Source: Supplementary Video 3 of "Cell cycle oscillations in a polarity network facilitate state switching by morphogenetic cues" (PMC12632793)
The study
The authors use live imaging, drug and optogenetic perturbations and modelling to ask how the PAR polarity network relates to the mitotic kinase CDK-1. In a polarized zygote, anterior PARs such as PAR-6 and posterior PARs such as PAR-2 occupy opposing membrane domains.

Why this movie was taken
To inhibit CDK-1 acutely while the cytoskeleton is also disrupted. Both embryos receive 1NA-PP1 (blocks only analog-sensitive CDK-1), latrunculin A (against actin) and nocodazole (against microtubules). Top row: wild-type cdk-1, the control; bottom row: analog-sensitive cdk-1. Columns: left, PAR-6::mNG after background subtraction (bg-), in a colour map running from dark blue (low) to yellow (high); middle, the same PAR-6 signal in grey; right, mCherry::PAR-2 in grey. Midplane confocal images; the printed clock gives minutes after drug treatment, 0 to 12, over 13 frames. No scale bar is visible in the frames checked.

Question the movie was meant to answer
How do the membrane distributions of PAR-6 and PAR-2 behave over time after treatment, and do the two genotypes differ?

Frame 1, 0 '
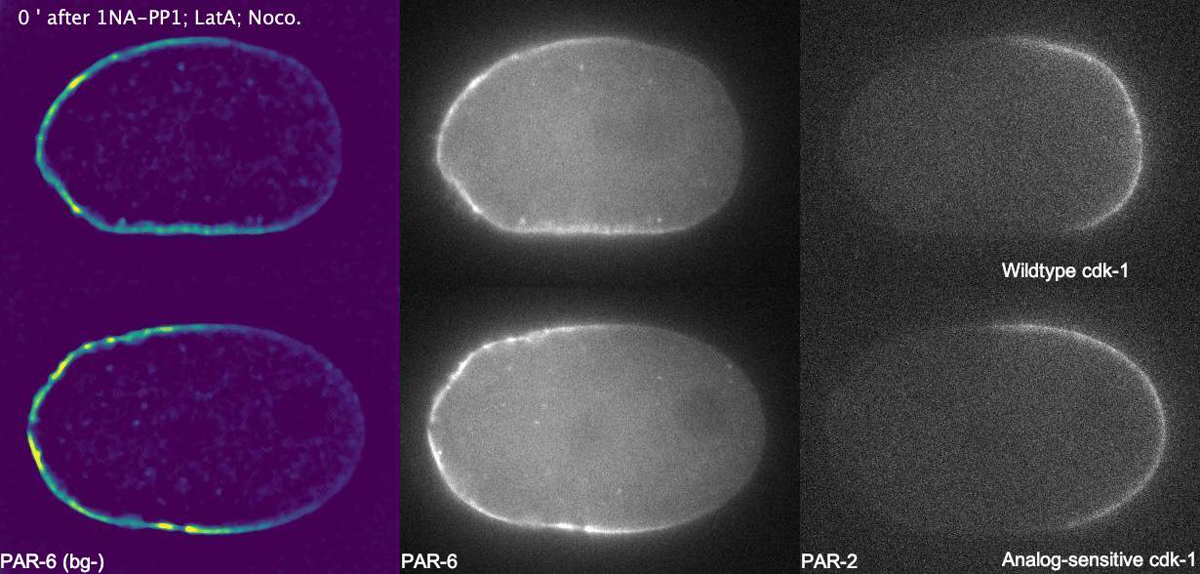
Each embryo is a one-cell C. elegans zygote whose membrane is divided between two mutually antagonistic PAR groups. From other work, PAR-6 works with the kinase PKC-3 at the anterior, bound to CDC-42 or clustered with PAR-3. PKC-3 phosphorylates PAR-2 and drives it off the membrane, while PAR-2 recruits PAR-1, which phosphorylates PAR-3 and so opposes the anterior complex [PMC5563072]. Both groups exchange with cytoplasmic pools. Actomyosin flow normally carries anterior PARs forward as polarity is established, and microtubules can help PAR-2 load at the posterior. Latrunculin and nocodazole should remove both aids, leaving mainly membrane binding, diffusion and reaction. Since 1NA-PP1 should block only the analog-sensitive kinase, the comparison asks whether CDK-1 activity affects that remaining PAR balance.

At the start, both zygotes are already polarized, so the test concerns how an existing pattern is kept or changed. PAR-6 is enriched around the anterior and fades toward the posterior, where PAR-2 forms a complementary cap. Bright patches punctuate both PAR-6 domains, probably clusters of PAR-3-associated complex, and in both embryos PAR-6 reaches farther back along one flank than the other. In the analog-sensitive embryo two rounded regions exclude cytoplasmic PAR-6, one near the posterior pole and a fainter one near mid-embryo, about a third of the embryo length apart; they are probably the two pronuclei, still separate. The control shows one such region in this plane.

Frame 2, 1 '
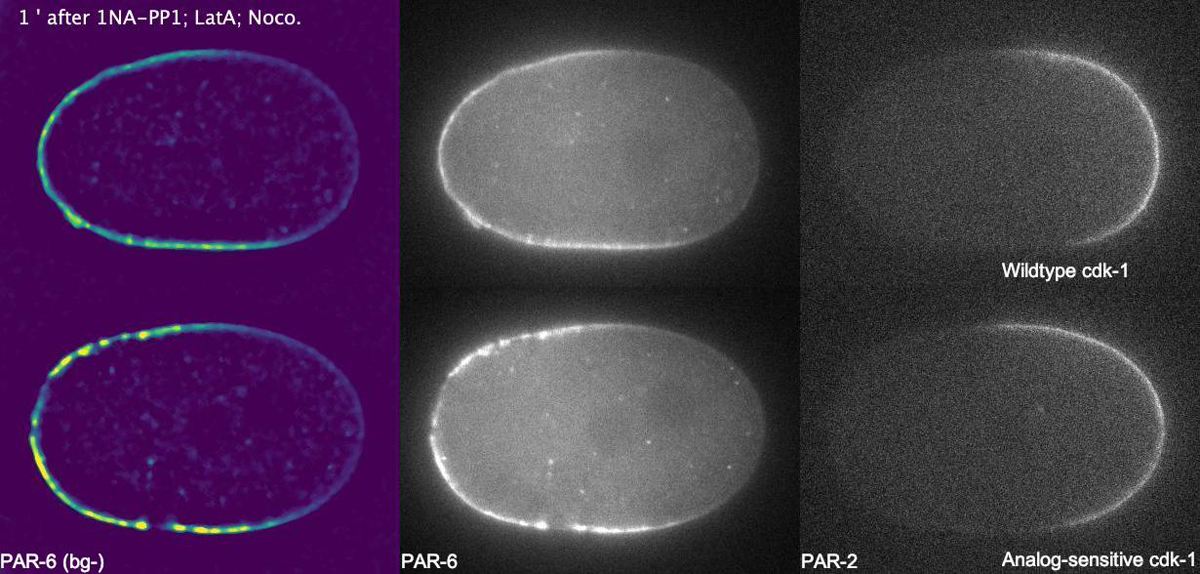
In the embryo whose CDK-1 can be inhibited, PAR-6 is gathering into clusters within its anterior domain: the fairly continuous band has broken into brighter patches separated by dimmer membrane along the pole and both flanks. The control goes the other way, its PAR-6 becoming smoother with fewer intense patches, so shared cytoskeletal disruption alone does not readily explain the difference. From other work, PLK-1, which acts downstream of CDK-1, phosphorylates PAR-3 and limits its oligomerization [PMC7859328]. Losing CDK-1 activity could therefore let PAR-3 clusters grow and hold more PAR-6, though one minute is early and membrane folding could brighten some patches.

In the same embryo the two PAR-6-poor regions come together, their centres closing from about a third of the embryo length to under a fifth. This looks like pronuclear meeting, which would place the zygote just before mitosis and suggests that microtubules could still move nuclei when the drugs were added, although a shift of focal plane could exaggerate the approach.

The control rounds out and its ruffled flank smooths, perhaps as latrunculin relaxes cortical tension. PAR-2 keeps its posterior cap in both zygotes and even strengthens slightly, so the anterior change has not yet cost PAR-2 any territory.

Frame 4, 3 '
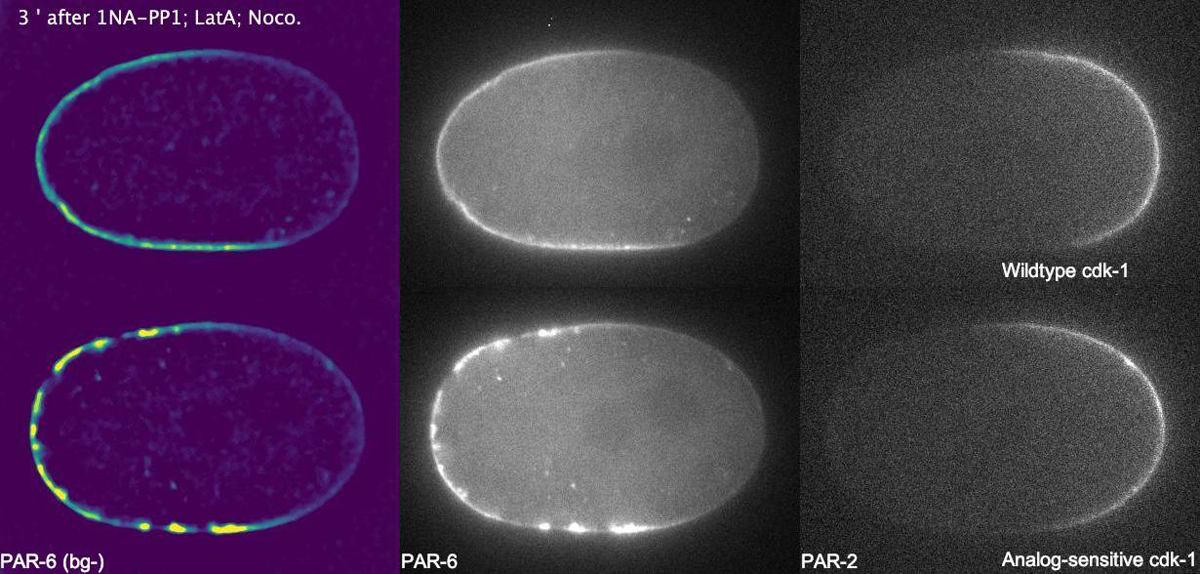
With CDK-1 inhibited, PAR-6 coarsens into fewer, larger clusters while the membrane between them dims. The order is not simple: at 2 minutes patches along the anterior flanks form longer bright stretches, and by 3 minutes these give way to compact, well-separated clusters. This probably reflects PAR-6 exchanging and being captured by growing PAR-3 assemblies, or neighbouring clusters merging. With actin disrupted, cortical flow is an unlikely driver, though some patches bulge inward, so membrane folding may still add to their brightness.

The control keeps a mostly continuous PAR-6 band with only small bright spots, which strengthens the case that the clustering depends on CDK-1 loss rather than on the cytoskeletal drugs alone.

PAR-2 does not fill the PAR-6-poor gaps, so residual anterior kinase activity probably still excludes it there. Its cap in the inhibited embryo, which spread to about 44% of the visible outline at 2 minutes, draws back to about 40% by 3 minutes, receding on both flanks. In the control the cap keeps its 38–39%. The polarity boundary may therefore be starting to yield to the anterior side, but one minute of change is too little to be sure.

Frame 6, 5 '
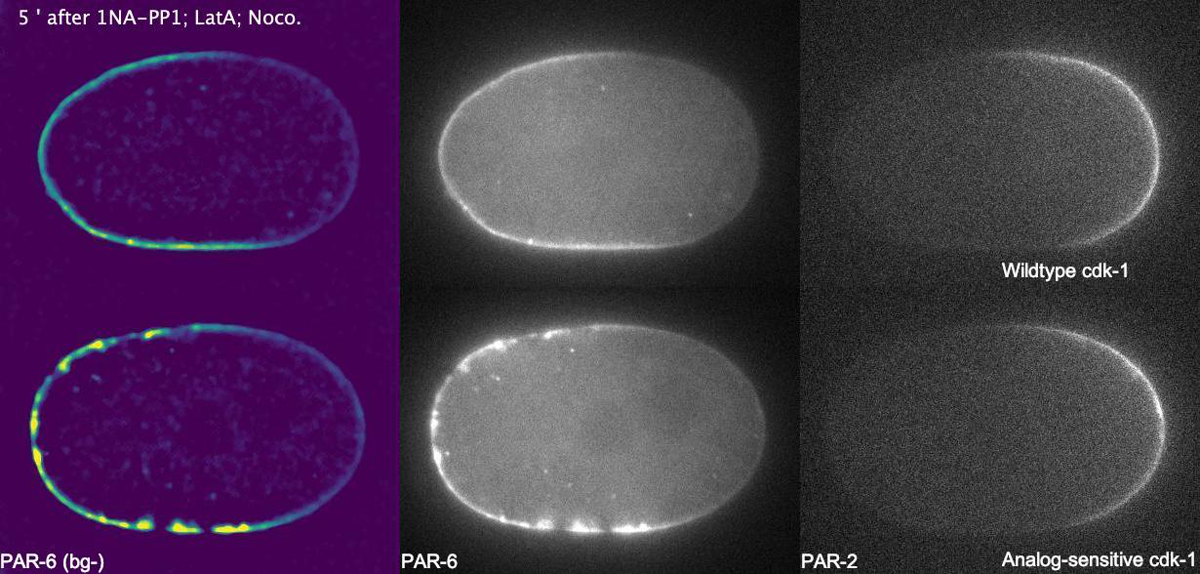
With CDK-1 inhibited, the posterior domain is now losing ground. PAR-2 withdraws from both flanks while it brightens toward the posterior pole, and its cap shrinks from about 40% to 35% of the visible outline between 3 and 5 minutes. Faint, unclustered PAR-6 rises on the membrane PAR-2 leaves. The control's cap holds at about 38%, so the cytoskeletal drugs alone do not explain the retreat. Anterior PARs probably advance because posterior antagonism weakens: in other movies of this study, PAR-1 and CHIN-1 leave the posterior membrane when CDK-1 is inhibited, and other work shows that these two proteins keep anterior PARs out of the posterior [PMC5563072].

PAR-6 clustering persists but no longer coarsens. The large assemblies on one anterior flank hold their positions, as expected if cortical flow is gone and big clusters diffuse slowly, and near the pole several patches give way to two main ones.

In the control, PAR-6 stays a continuous band, and the PAR-6-poor region in the cytoplasm, visible until 4 minutes, is gone at 5. Nuclear envelope breakdown would do this, though the nucleus could have left the plane. The two regions in the inhibited embryo remain side by side, consistent with CDK-1 being needed for mitotic entry.

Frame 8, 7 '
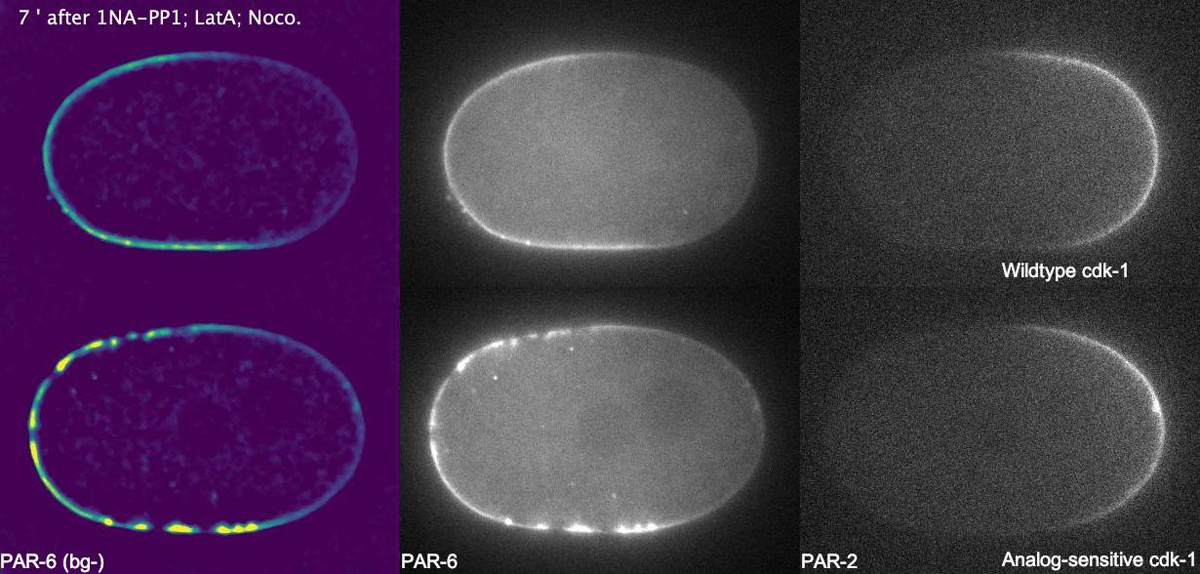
With CDK-1 inhibited, PAR-6 stays clustered but the clusters keep remodelling instead of fusing into ever fewer. On one anterior flank, broad patches reorganize by 6 minutes, with a strong cluster near the shoulder, and by 7 minutes a string of smaller beads trails it along the membrane. On the opposite flank, assemblies keep roughly their places, while the most posterior one becomes more beaded. Limited lateral movement with continuing local exchange, or splitting of PAR-3-based assemblies, would probably explain this.

The boundary shift continues more slowly: the PAR-2 cap covers about 33% of the visible outline, down from 35% at 5 minutes, while the control's stays near 39%. PAR-6 on the inhibited embryo's posterior membrane keeps rising as a thin, even layer without large clusters. From other work, PAR-6 bound to CDC-42 is diffuse and carries active PKC-3, whereas clusters hold PKC-3 inactive [PMC5563072], so the diffuse pool is the likelier one to displace PAR-2.

A bright PAR-2 focus stands out near the posterior pole of the same embryo at 6 and 7 minutes. PAR-6 brightens at the same spot, which favours a small membrane fold over a cluster of PAR-2 alone.

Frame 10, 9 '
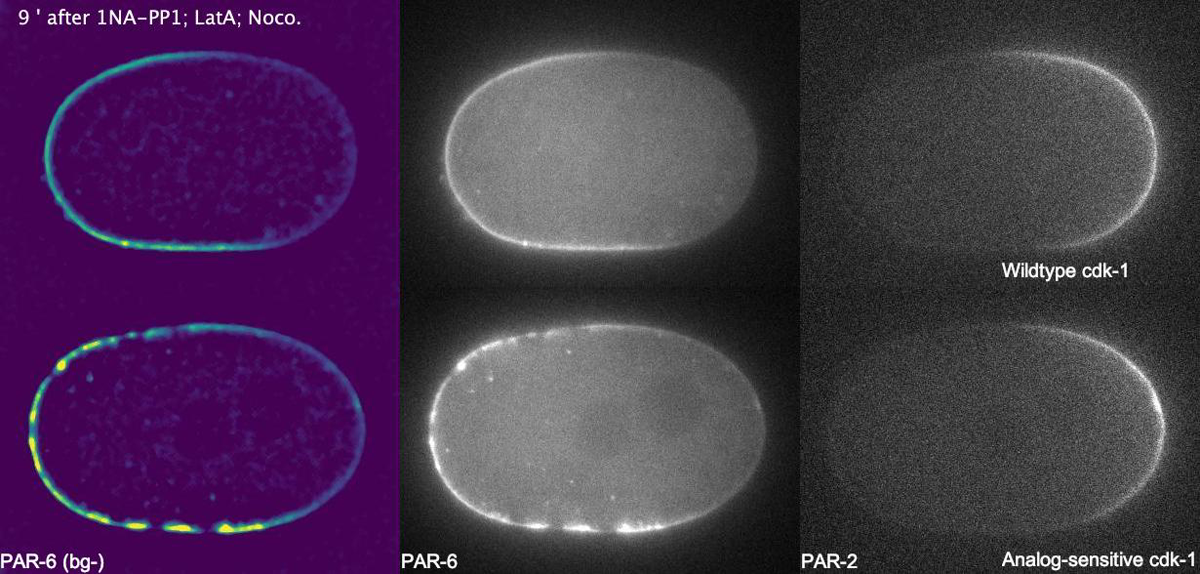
With CDK-1 inhibited, PAR-6 clustering has settled into a slow phase: the main assemblies persist, while weaker ones lose definition. The cluster at the anterior shoulder stays compact, but the beads trailing behind it dim between 7 and 9 minutes. On the opposite flank, the large assemblies keep their places and look slightly less intense, while the membrane between them stays nearly free of PAR-6. Small clusters probably release PAR-6 to the membrane or cytoplasm while larger ones retain it, although focus or bleaching could contribute to the dimming.

PAR-2 goes on withdrawing from the flanks, its cap now about 31% of the visible outline, and PAR-6 reaches farther back on both sides. The control's cap is, if anything, slightly wider, at about 40%. The retreat is slower than between 2 and 5 minutes, as if the two domains were nearing a new balance. The posterior PAR-2 focus loses its compact shape by 9 minutes but still coincides with raised PAR-6.

The control's PAR-6 remains a smooth band with an occasional spot. The inhibited embryo's two PAR-6-poor regions, side by side since 1 minute, are still intact. These are probably pronuclei held before envelope breakdown, although no nuclear marker confirms it.

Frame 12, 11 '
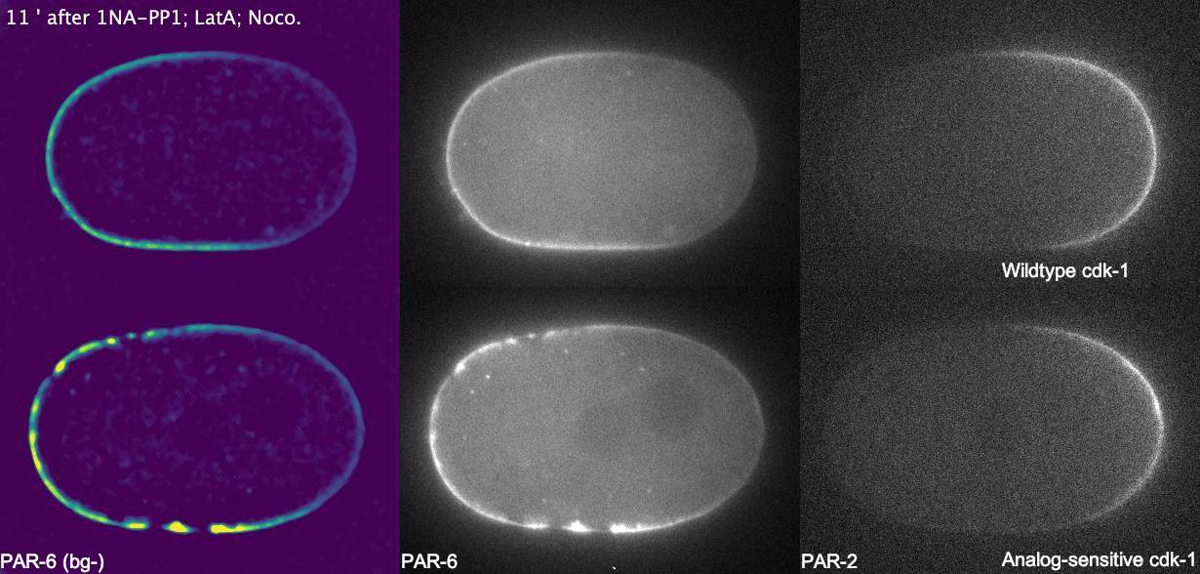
With CDK-1 inhibited, PAR-6 clusters change shape without changing place. On one anterior flank, the long assemblies contract: the middle one shortens into a compact mass bulging inward, and its posterior neighbour draws into a denser patch. On the opposite flank, the beads behind the shoulder cluster stay separate through 10 and 11 minutes. PAR-6 is probably being recaptured locally by persistent PAR-3 assemblies, though membrane folding may thicken the inward bulges.

The boundary shift has nearly stopped. The PAR-2 cap narrows only from about 31% to 30% of the visible outline and stays brightest at the posterior pole, while thin PAR-6 now lines much of the membrane PAR-2 has left. Polarity is therefore weakened at the flanks but not lost, probably because PAR-2 still holds its own ground near the pole. PAR-2 still does not enter the gaps between PAR-6 clusters.

The control's PAR-6 stays continuous, with one small spot persisting on its flank, and its PAR-2 cap remains broad. The paired PAR-6-poor regions persist in the inhibited embryo, whereas none is visible in the control, which fits intact pronuclei in one and envelope breakdown in the other.

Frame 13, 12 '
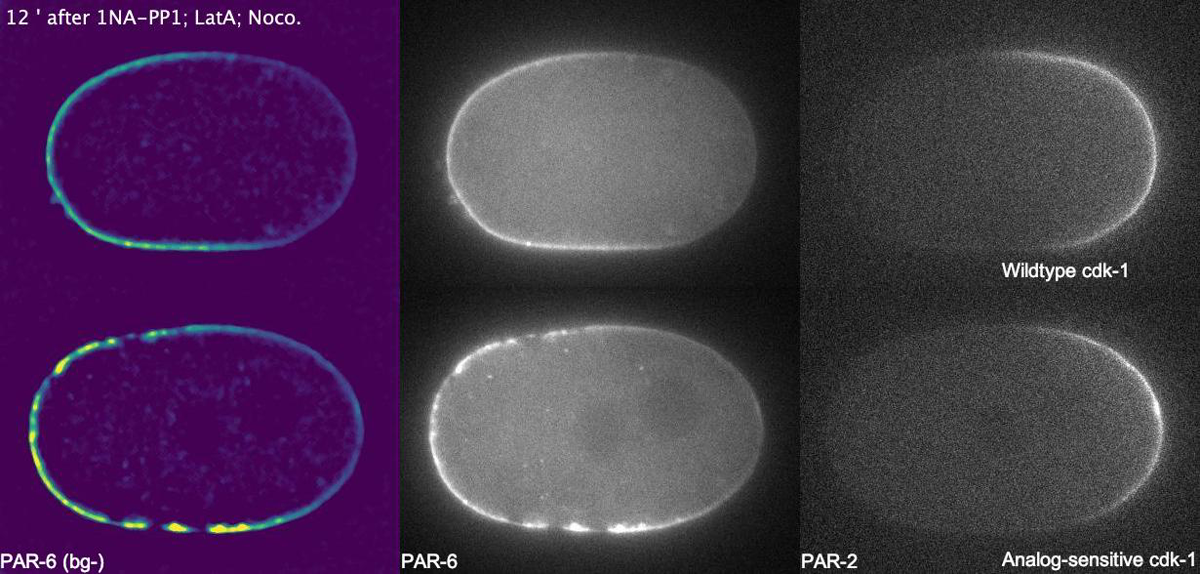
With CDK-1 inhibited, PAR-6 stays in clusters that persist in place while their outlines keep changing. The middle flank assembly flattens slightly and its posterior neighbour divides into several peaks; on the opposite flank, the shoulder cluster joins a longer bright stretch. Local PAR-6 exchange within stable PAR-3-based assemblies probably explains this, though focus may contribute. The control's PAR-6 remains a nearly continuous band with one small spot.

The domains end differently from how they began. With CDK-1 inhibited, the PAR-2 cap covers about 30% of the visible outline, down from 41% at the start and 44% at 2 minutes, and PAR-6 has advanced posteriorly on both flanks. The control's cap went from 35% to 41%. Over 12 minutes, then, CDK-1 inhibition both clusters PAR-6 within its domain and moves the boundary toward the posterior, without actin flow or microtubules being needed. Opposing domains still survive, probably through continuing PAR antagonism.

The inhibited embryo's two PAR-6-poor regions remain intact, so the control has probably entered mitosis while this embryo has not. One embryo per genotype cannot separate a direct effect of the kinase from this cell-cycle difference.

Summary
The zygote keeps two membrane domains through mutual antagonism: anterior PAR-6 complexes exclude PAR-2, while the posterior PARs oppose the anterior complex. Both embryos started polarized, with PAR-6 already somewhat patchy. In the control, PAR-6 smoothed from 1 minute and stayed a nearly continuous anterior band, while the PAR-2 cap held or widened slightly, from 35% to about 41% of the visible outline. With CDK-1 inhibited, two things changed. PAR-6 gathered into patches by 1 minute and into strong, separated clusters by 3, which then remodelled but largely kept their places, as expected without actin-driven flow. From 3 minutes PAR-2 also withdrew from both flanks, its cap shrinking from 44% of the outline at 2 minutes to 35% at 5 and 30% at 12. Thin, unclustered PAR-6 advanced behind it while PAR-2 stayed bright at the pole.

Probably PAR-3 assemblies enlarge when CDK-1, perhaps through PLK-1 [PMC7859328], no longer restrains them. The advance probably reflects weaker posterior antagonism: in other movies of this study PAR-1 and CHIN-1 leave the posterior membrane under the same inhibitor, and both normally prevent anterior PARs from invading [PMC5563072].

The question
The genotypes differ in both proteins. PAR-6 remains a smooth band in the control but forms persistent anterior clusters and spreads posteriorly when CDK-1 is inhibited. PAR-2 keeps a broad cap in the control but retreats toward the pole in the inhibited embryo, mostly between 2 and 6 minutes. Polarity is shifted and not lost.

The movie answers the question partly. It shows that clustering and the boundary shift can arise despite latrunculin and nocodazole, so intact actin and microtubules are probably unnecessary. It has one embryo per genotype and no actin or microtubule marker. It does not separate direct CDK-1 action from a cell-cycle change, show PAR-1 or CHIN-1, or identify PAR-3 as the scaffold.

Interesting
1. The PAR-6 that invades the posterior is diffuse, while the anterior pool is clustered. The invader may be the CDC-42-bound pool that carries active PKC-3, released as CHIN-1 leaves. Confidence is moderate to high in the shift, since cytoplasmic PAR-2 signal does not fall and the control's cap does not shrink; it is low in the mechanism. Test with CDC-42 and CHIN-1 reporters and with chin-1 or par-1 loss, in many embryos.

2. The inhibited embryo's two PAR-6-poor regions come together in the first minute and stay intact to 12, while the control's single region vanishes between 4 and 5 minutes. These are probably pronuclei, with envelope breakdown only in the control. In this study's PAR-1 movie, paired nuclei likewise stay intact under the inhibitor and disappear only after washout. Confidence is high that they are nuclei and moderate about breakdown. Test with histone and lamin markers in z-stacks.

3. Small PAR-6 puncta lie in the cytoplasm near the inhibited embryo's anterior shoulder, clearest from 2 minutes and still present at 12. They could be internalized membrane or detached PAR assemblies. Confidence is high that they exist, low about their identity; the control has a few puncta too, mostly early. Test with PAR-3 and membrane co-labelling, fast tracking and an endocytosis block.

